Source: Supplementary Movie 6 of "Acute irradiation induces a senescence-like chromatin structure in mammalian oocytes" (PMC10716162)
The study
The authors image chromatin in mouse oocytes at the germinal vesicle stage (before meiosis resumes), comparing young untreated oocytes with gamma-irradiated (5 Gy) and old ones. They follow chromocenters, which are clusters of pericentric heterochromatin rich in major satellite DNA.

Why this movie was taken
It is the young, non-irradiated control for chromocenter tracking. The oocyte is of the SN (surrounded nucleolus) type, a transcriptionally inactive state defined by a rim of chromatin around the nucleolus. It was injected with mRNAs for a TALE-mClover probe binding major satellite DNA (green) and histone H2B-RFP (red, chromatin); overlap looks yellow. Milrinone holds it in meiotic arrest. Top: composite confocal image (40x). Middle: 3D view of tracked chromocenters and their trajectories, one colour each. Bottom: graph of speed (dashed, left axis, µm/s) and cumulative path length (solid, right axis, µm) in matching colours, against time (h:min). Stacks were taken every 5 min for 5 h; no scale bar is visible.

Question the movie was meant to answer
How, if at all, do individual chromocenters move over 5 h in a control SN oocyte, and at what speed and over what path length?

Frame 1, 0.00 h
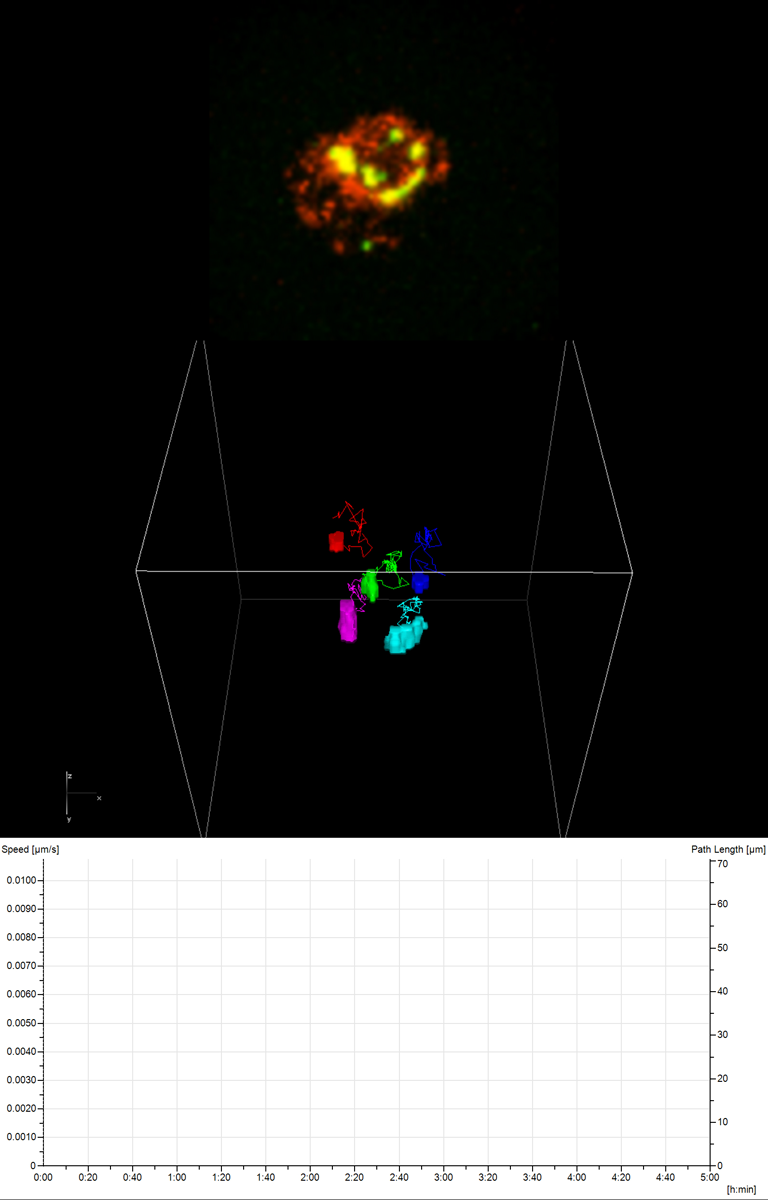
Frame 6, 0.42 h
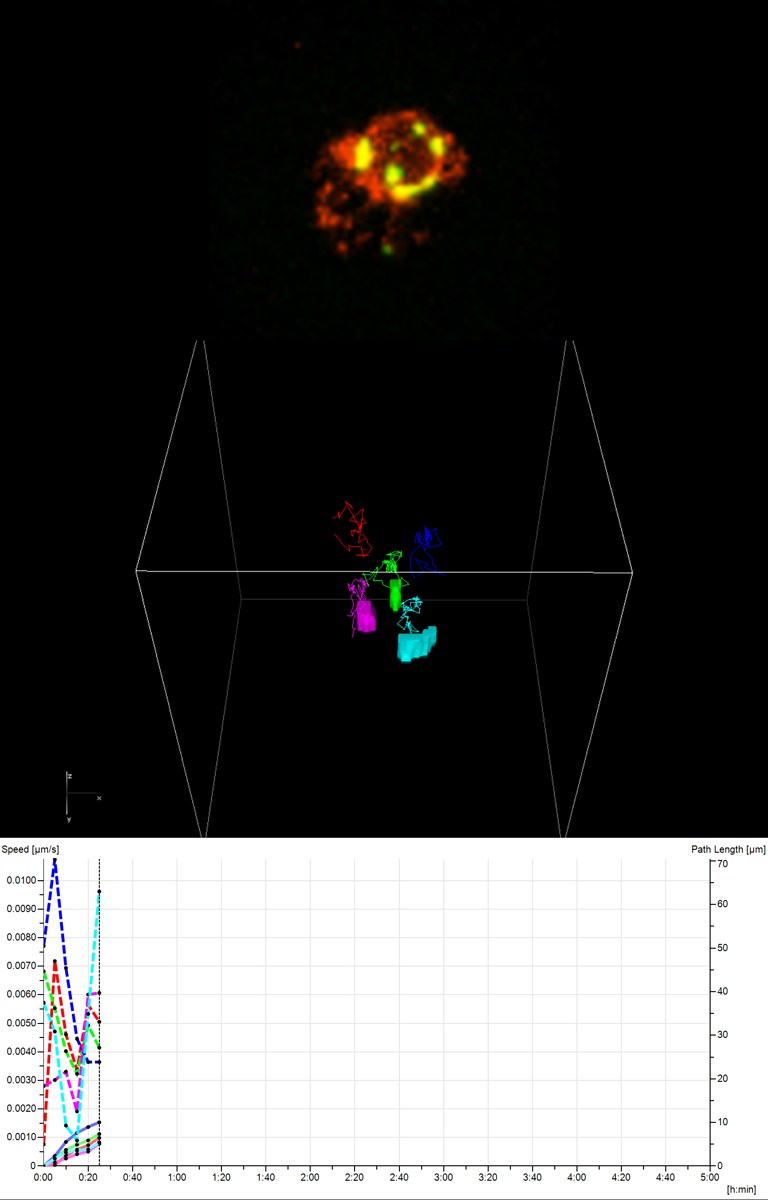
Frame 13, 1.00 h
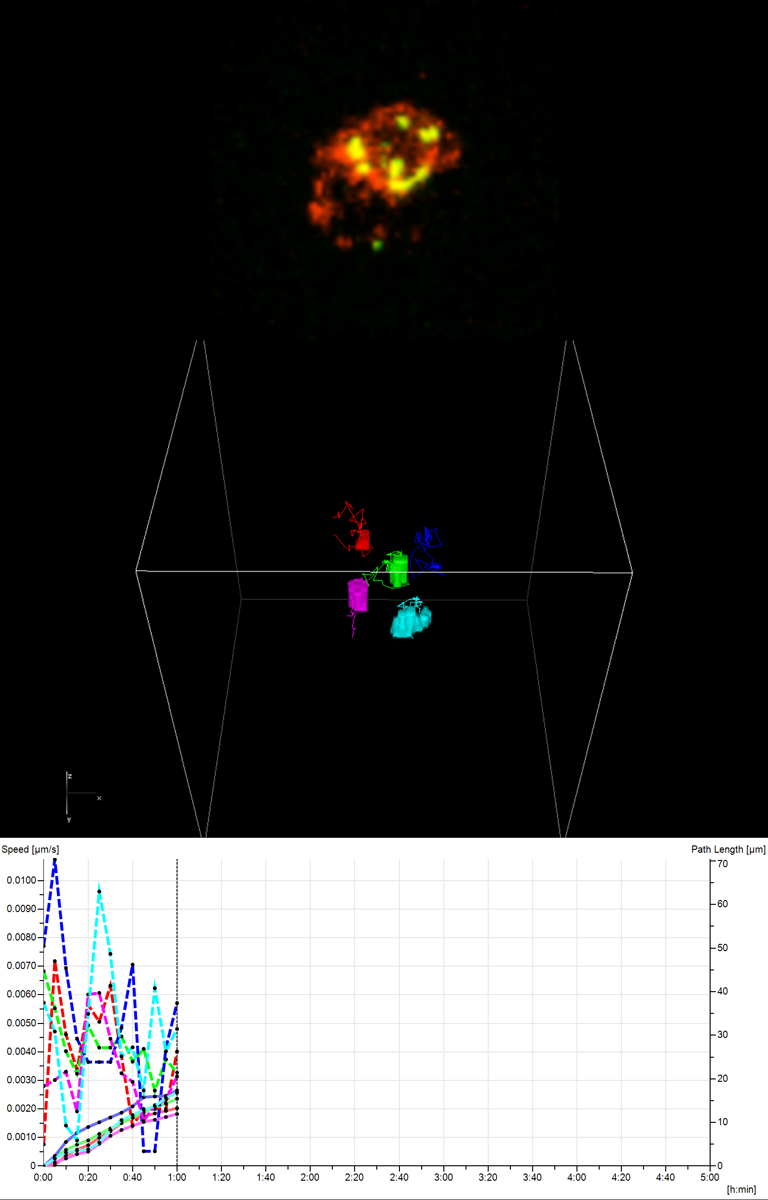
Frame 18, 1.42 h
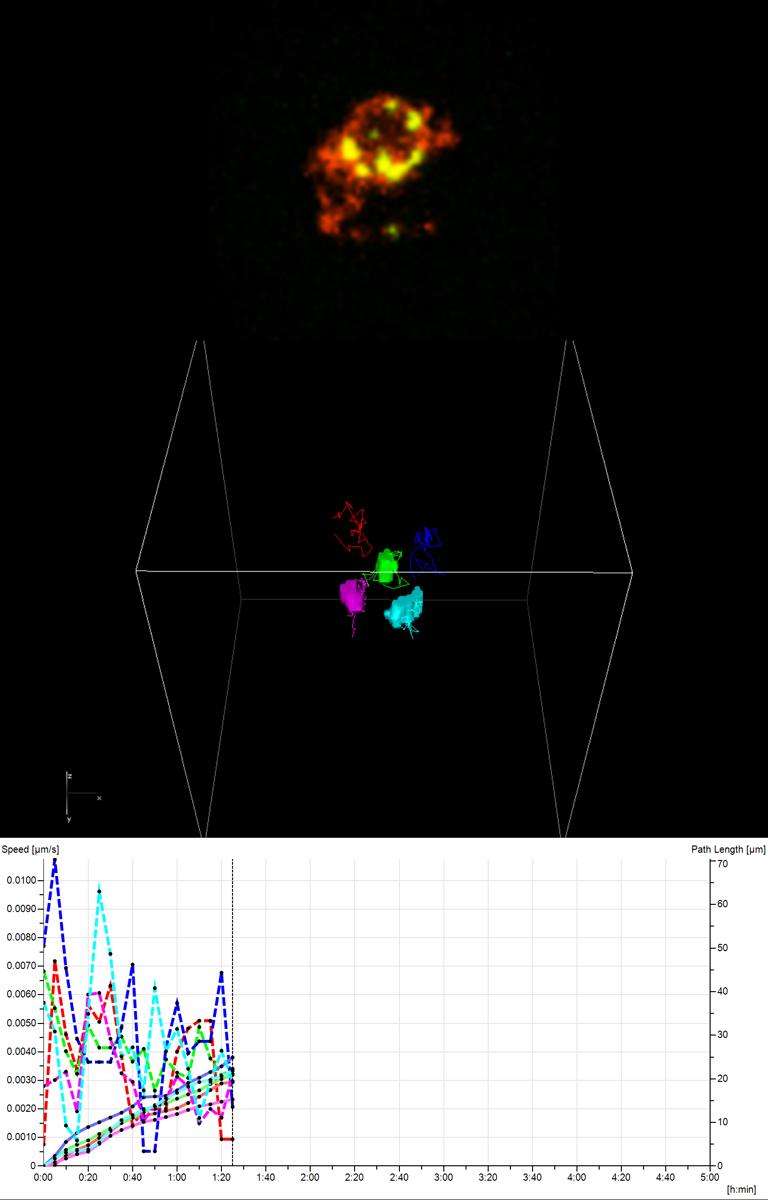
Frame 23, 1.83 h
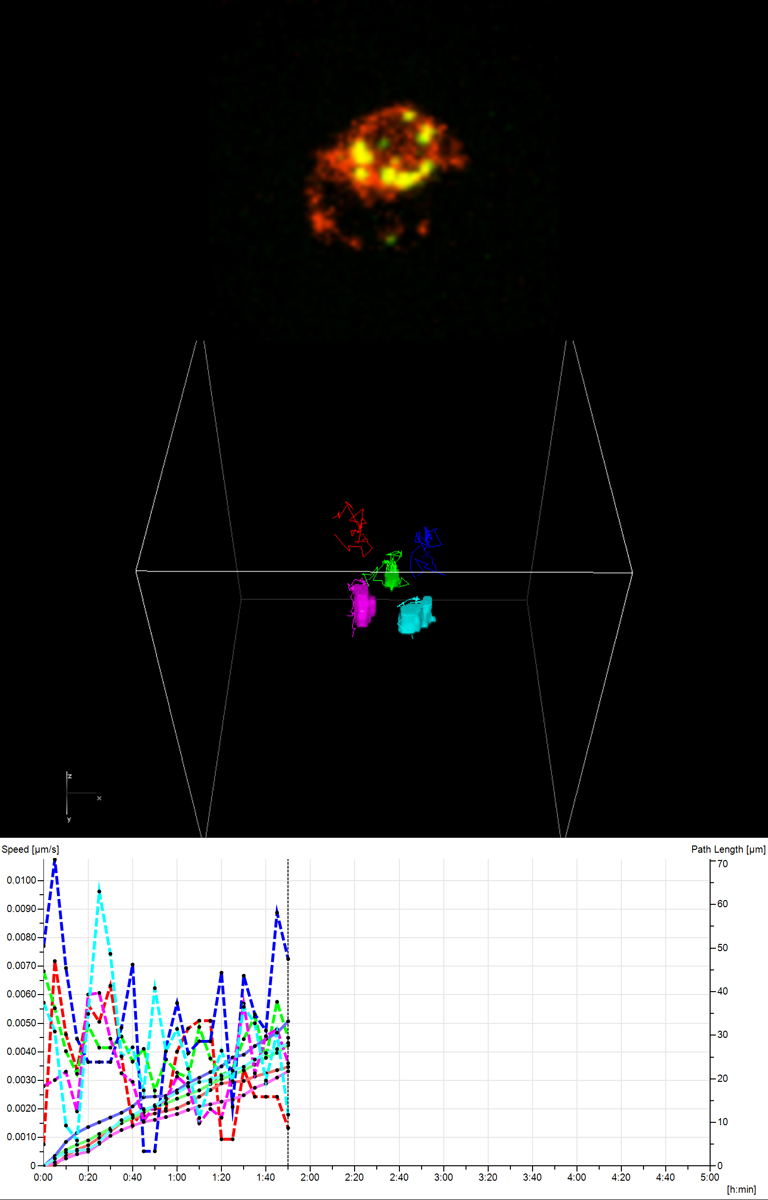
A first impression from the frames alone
One chromocenter changes neighbours: from the large cluster's side to the arc, then back toward the large cluster. Seen: the inner focus starts with a gap on both sides, reaches the arc's end by about 0.4-0.5 h, stays mostly in contact with it, loosens around 2.1-2.4 h, stands apart from about 4.2 h and closes on the large cluster by 4.8 h. At 5.0 h it is again a distinct lobe. The arc and large cluster keep their spacing far better than the inner focus does. The matching 3D surface also moves gradually toward the large cluster's surface after 4.5 h, so a sudden identity swap is unlikely. Established: SN chromocenters are perinucleolar and usually treated as a stable architecture. Inference: satellite clusters may slide on the nucleolar surface and make sticky but reversible contacts, even in a transcriptionally silent, undamaged nucleus. If so, contacts between chromosomes are not frozen in the SN state.

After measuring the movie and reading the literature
Chromosome-cluster neighbour swap is probably a projection effect
In one flattened movie of a mouse egg-cell nucleus, a DNA cluster seems to move from one neighbour to another and back, but the movie's own oblique 3D view shows it staying clear of the large cluster it seems to rejoin, which fits a group of clusters tilting by about 20 degrees.

In fully grown mouse oocytes, pericentric heterochromatin gathers into chromocenters around the nucleolus. The first reader saw one inner chromocenter leave the side of a large cluster, join a satellite arc and return within five hours, and proposed sliding and reversible contacts.

What could not be tested comes first. This is one event in one oocyte. No other control movie has a 3D panel, the raw stacks were unavailable, and I did not calibrate the reconstruction against the plotted speeds.

The two-dimensional sequence is there. The projected distance from inner focus to large cluster is 4.3 µm at first, about 7 µm through most of the movie and 3.3 µm in the last half hour, with the opposite change towards the arc.

The movie's oblique panel tells a different story. In 6 of 6 usable frames at the end, while the top view shows closure, inner focus and large cluster are 10-12 µm apart with a 2.5-5.0 µm gap between surfaces. The reader noted that the 3D surface moves towards the large cluster; it does so sideways only. The Methods describe 2 µm steps and maximum-intensity analysis, so overlap in depth is expected.

Combining both views with an inferred camera angle, distances from the inner focus vary by about 9% in 3D against 20-22% in projection. Rigid rotation leaves 36% of the configurational variance, against a shuffled mean of 54%; fitted turns are 19 degrees early and 21 late. Tilt is therefore a good, partial account. Its direction and cause are unmeasured: the oocyte may have rolled, or the nucleus or nucleolus turned.

Several results count against a pure tilt. The 3D distance to the large cluster drifts between 12.0 and 14.9 µm. My top-panel arc window depended on the inner focus. A second high-lying focus shifts with the inner focus (r = 0.83), but the arc does so as well (0.74), so this is not evidence about depth. The arc's surface includes a column at the inner focus at 0.5 h, and oblique gaps shrink to 1.1 and 0.5 µm soon after. One early, brief contact with the arc remains possible, so the refutation is strong for the late return and weaker for the early contact. Other foci also cross the same projected spot.

The nearest known work is the source itself: it already reports fusion, splitting and transient detachment of SN chromocenters, and plots this oocyte in Fig. 3a. What remains is a caution about reading contacts from flattened images.

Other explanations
1. True reversible exchange by sliding on the nucleolus (about 8%). For: the top-view sequence is gradual; G's surface moves towards M in x after 4.5 h; non-rigid residual. Against: G-M in the oblique view is 10-12 µm, with a 2.5-5.0 µm gap, in 6 of 6 usable late frames.
2. A brief real G-arc contact at 0.5-0.8 h in addition to tilt (about 20%, overlaps the best explanation). For: joined cyan surface at frame 7; oblique gaps 1.1 and 0.5 µm at frames 9 and 11. Against: the join lasts one frame, 2 µm sections and axial blur can cause it, and a small oblique gap does not prove 3D contact.
3. Independent smaller movements of G, M and arc at different depths, with projection overlap but no common tilt (about 12%). For: non-rigid residual and changing 3D G-M. Against: rotation beats shuffled positions.
4. Mixing up several foci. Other foci cross the same projected region; G's 3D surface x agrees with the followed blob (r = 0.89), so this adds uncertainty rather than explaining the sequence.
5. Stage drift alone: cannot change relative positions.

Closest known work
PMC10716162 (source, opened): nearest. Same oocyte; already reports that SN chromocenters fuse, split and oscillate at the nucleolus, so 'contacts are not frozen' is not new. Left over: only the caution that this projected exchange is not an exchange in the movie's own 3D view. PMC4263375 (opened, passages): nuclear rotation in mouse spermatocytes through early prophase, declining in diplotene; same kind of whole-nucleus motion, different cell and stage. PMC10380668 (opened, passages): review of SN/karyosphere chromatin; notes speckles only briefly touching the human nucleolus; no chromocenter rotation in passages read. PMC7054987 (abstract only): active diffusion centres the mouse oocyte nucleus. PMC3973286 (abstract only): major-satellite TALE imaging in mouse ES cells.

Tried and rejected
First 3D-panel segmentation split G at the box line and gave false jumps; repaired by closing across it. Frames 7, 59 and 60 left out of the rigid fit (merged, mis-segmented or clipped). Camera angles 35, 45, 55 deg tried: absolute depths change, the lower 3D variation does not. R-G comovement was meant as a depth test but the arc correlates too (0.74), so it is not used as support. Movie 7 is no positive control for exchange; none was found, so sensitivity to a real exchange is not shown beyond the small gaps and the join at frames 7-11. Not done: calibration to plotted speeds, a G-independent arc window, a null for single-segment rotations.

